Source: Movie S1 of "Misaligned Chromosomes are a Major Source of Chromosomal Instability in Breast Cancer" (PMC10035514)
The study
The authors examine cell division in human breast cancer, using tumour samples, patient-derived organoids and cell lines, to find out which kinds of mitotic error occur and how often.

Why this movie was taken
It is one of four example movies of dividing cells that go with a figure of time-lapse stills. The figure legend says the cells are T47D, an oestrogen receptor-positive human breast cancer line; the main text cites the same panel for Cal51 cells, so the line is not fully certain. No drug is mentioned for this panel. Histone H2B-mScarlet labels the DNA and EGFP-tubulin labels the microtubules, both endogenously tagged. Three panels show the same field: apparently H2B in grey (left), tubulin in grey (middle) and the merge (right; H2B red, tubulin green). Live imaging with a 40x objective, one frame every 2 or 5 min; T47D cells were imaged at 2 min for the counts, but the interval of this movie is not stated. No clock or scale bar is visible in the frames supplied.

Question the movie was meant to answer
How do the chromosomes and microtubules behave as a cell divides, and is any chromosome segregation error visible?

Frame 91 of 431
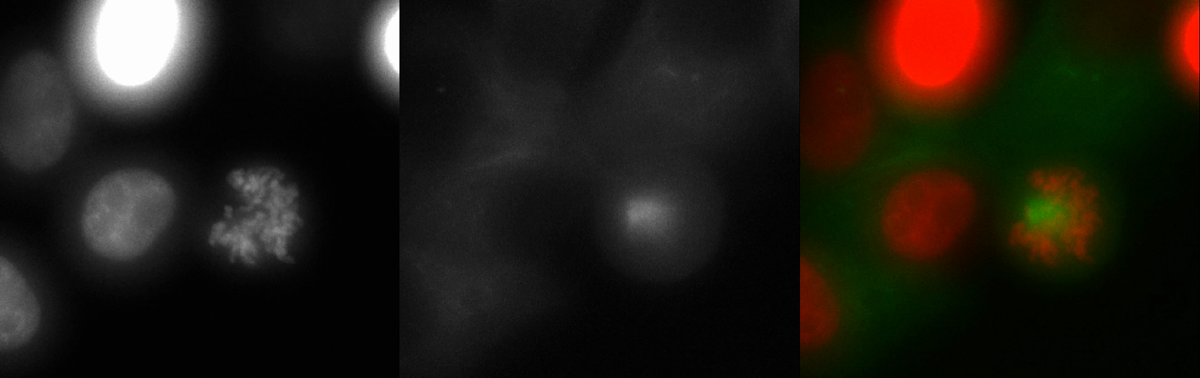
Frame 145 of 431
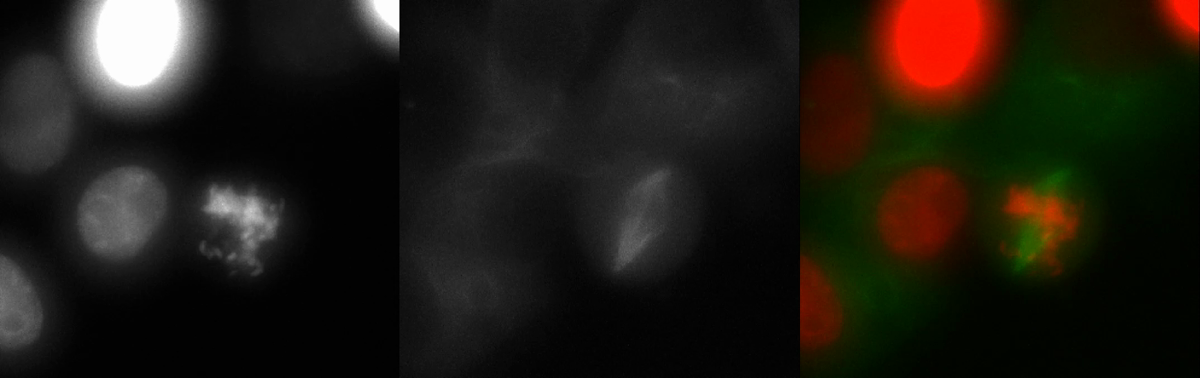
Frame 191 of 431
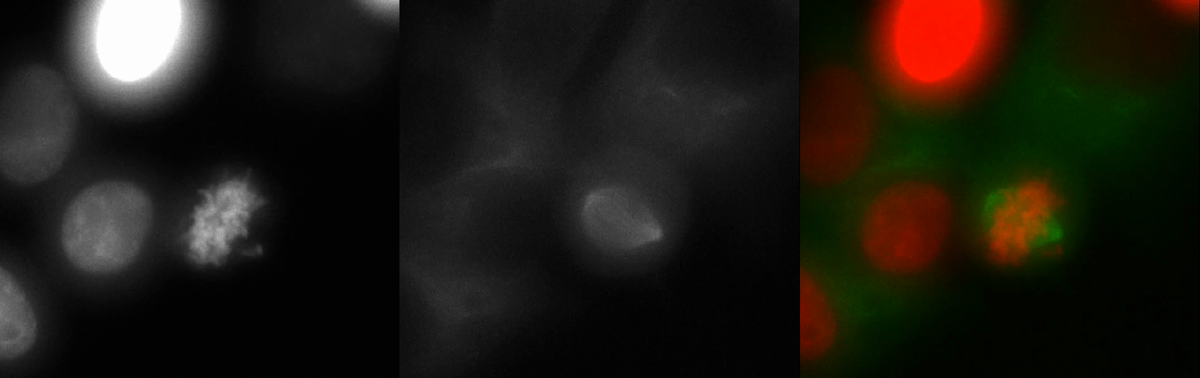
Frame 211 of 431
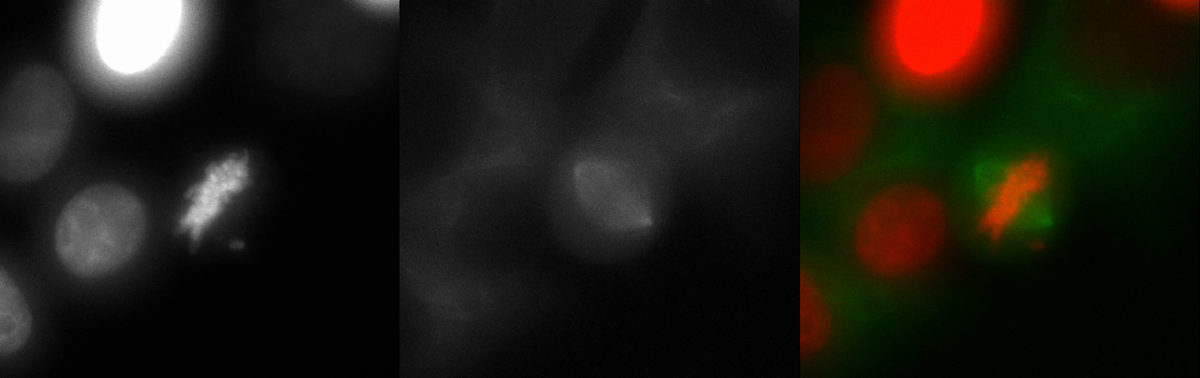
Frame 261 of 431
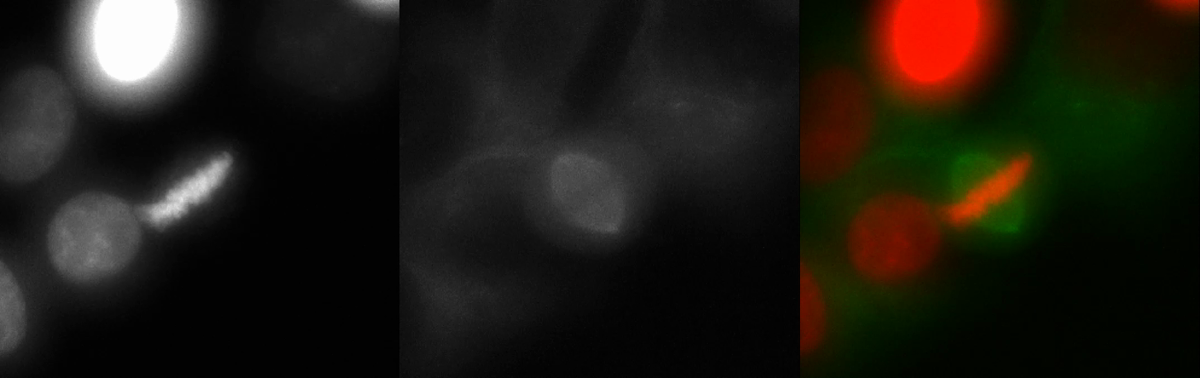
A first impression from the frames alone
All visible late chromosomes gather at one pole, which is also the sharper, brighter one. Frames: when the bipolar spindle appears (145-160), the unaligned H2B pieces trail toward the lower pole only. As the spindle turns, the last unaligned piece (about 181-221) stays on the side of what is probably the same pole. EGFP-tubulin is tightly focused and bright at that pole in 185-211, while the opposite pole is blunter and fainter. Established: in human cells unaligned chromosomes have been reported to be biased toward the pole with the older centrosome, where kinetochore microtubules differ in stability. Inference: a difference between the poles, such as centrosome age or maturation, may decide where late chromosomes collect. Spindle tilt, with one pole in better focus, could produce the brightness difference but does not by itself explain the one-sided chromosomes. The notes followed the late chromosome but did not link it to pole asymmetry.

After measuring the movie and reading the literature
Late chromosomes at one pole, weak brightness link
In one dividing breast cancer cell the last chromosomes to line up stayed beside one end of the spindle for roughly 18 minutes, but that end was clearly the brighter one in only 4 of 9 exposures, and in a second cell the end holding the late chromosomes was clearly the dimmer one in 6 of 15 and the brighter one in 2, so the proposed link is not supported.

The tests that could establish a cause (a centrosome-age marker, z-stacks, tracing each chromosome from envelope breakdown) cannot be run on these movies. What follows is one cell, compared with three others.

When a cell prepares to divide, most chromosomes line up midway between two spindle poles; a few that lie close to a pole arrive late. The first reader saw the late ones beside one pole, thought that pole brighter and sharper, and suggested centrosome age.

The movie is about 44 exposures, each shown ten times; the interval is nine exposures, roughly 18 minutes if the figure's clock applies. The chromosome half holds in this cell. At 145-155, 10-13% of the DNA signal trails toward the lower pole against 1.5-2.5% toward the upper. From 175 to 225 separate DNA is 15-29 pixels from that pole, then joins the plate. Summed DNA reverses at 175-205, when the mass is broad, so "all" is too strong. The spindle turns by at most 31 degrees per exposure, so the pole is probably the same.

The brightness half is weak. Against flanking cytoplasm the lower pole is brighter beyond placement error in 4 of 9 exposures and undecided in 5. Another background choice favours it in 8 of 9, while raw values show little difference. It is the broader pole at 165-175. The excess remains at 235-265 after the late chromosomes have gone.

S2 is the only companion with lasting late chromosomes at a pole, with one exception at 65. There the same pole is securely dimmer in 6 of 15 exposures, brighter in 2 and undecided in 7. S3, by eye, has a sharper pole without a late chromosome; S4 has similar poles. The pairing therefore repeats in 0 of 3.

The simplest reading, an inference, is that the late chromosomes began near one pole of a spindle that emerged from a one-sided arrangement, and that pole appearance varied with tilt and focus. The spindle does shorten from 102 to about 70 pixels, but brightness did not follow length (rho 0.20, p 0.47), so tilt is not proved. Chance is not excluded.

A bias of unaligned chromosomes toward the old centrosome is published, 61% in untreated HeLa, with equal nucleation at both poles; tubulin brightness cannot stand in for age. Late congression of polar chromosomes is also known. The source paper calls this division normal, and its stills skip the late alignment. What is left is one unmarked example of a known behaviour.

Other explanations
A. Lasting pole difference such as centrosome age decides where late chromosomes collect (about 10%). FOR: one-sided in 2 of 2 cells that have late chromosomes; outside-pole background keeps the lower pole brighter in most exposures; the difference outlasts the late chromosomes. PMC4579388 reports 61% of unaligned chromosomes at old centrosomes in untreated HeLa. AGAINST: no age marker; that paper found equal microtubule nucleation at old and young poles, so brightness does not read age; S2 goes mostly the other way; two cells cannot test 61:39.
B. Late chromosomes or their fibres brighten the pole (about 5%). AGAINST: excess remains at 235-265 after they have gone; S2's pole with them is mostly dimmer.
C. Transient third pole or splitting of the lower pole (about 5%). FOR: T-like DNA at 145, broad lower edge at 165-175. AGAINST: only two foci after contrast filtering; two-way anaphase. A faint or out-of-focus pole is not excluded.
D. Chance, no bias at all (about 15%): not excluded with one cell, since its chromosomes are not independent.
E. Pole swap, saturation, splicing: not supported. Bleaching was not tested, but acts on both poles of one frame alike.

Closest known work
Nearest, opened: PMC4579388 (eLife 2015). Same: unaligned chromosomes favour one pole in human cells (old centrosome, 61.2% untreated HeLa, 64-72% in low nocodazole). Differs: marked centrosomes, many cells; equal nucleation, no brightness link. Left as new here: only one unmarked breast cancer example of one-sided late chromosomes, whose pole age is unknown.
Opened: PMC13258745 (eLife 2026). Same: chromosomes behind poles congress late. Differs: actomyosin contraction; no pole preference or brightness in the passages read.
Not opened (abstract openings): PMC6406671, CENP-E and polar chromosomes; PMC6359495, delayed alignment raises missegregation.

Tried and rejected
Outside-pole background gives a larger, steadier excess at the lower pole; rejected because haze differs beyond the two poles, but it is the measurement most favourable to the first reader. Summed H2B beyond the plate fails for small pieces and tilted plates: in S2 it found more DNA on the left in 7 of 15 exposures despite visible pieces on the right; discrete pieces (S1 only) and direct view were used instead. Length v brightness was null. A tripolar spindle was sought and not seen. S2 was re-measured with jitter: this reduced the secure dimmer count from 9 to 6 of 15 and the brighter count from 4 to 2. Poles were placed by hand, and in S1 moved to a nearby peak.

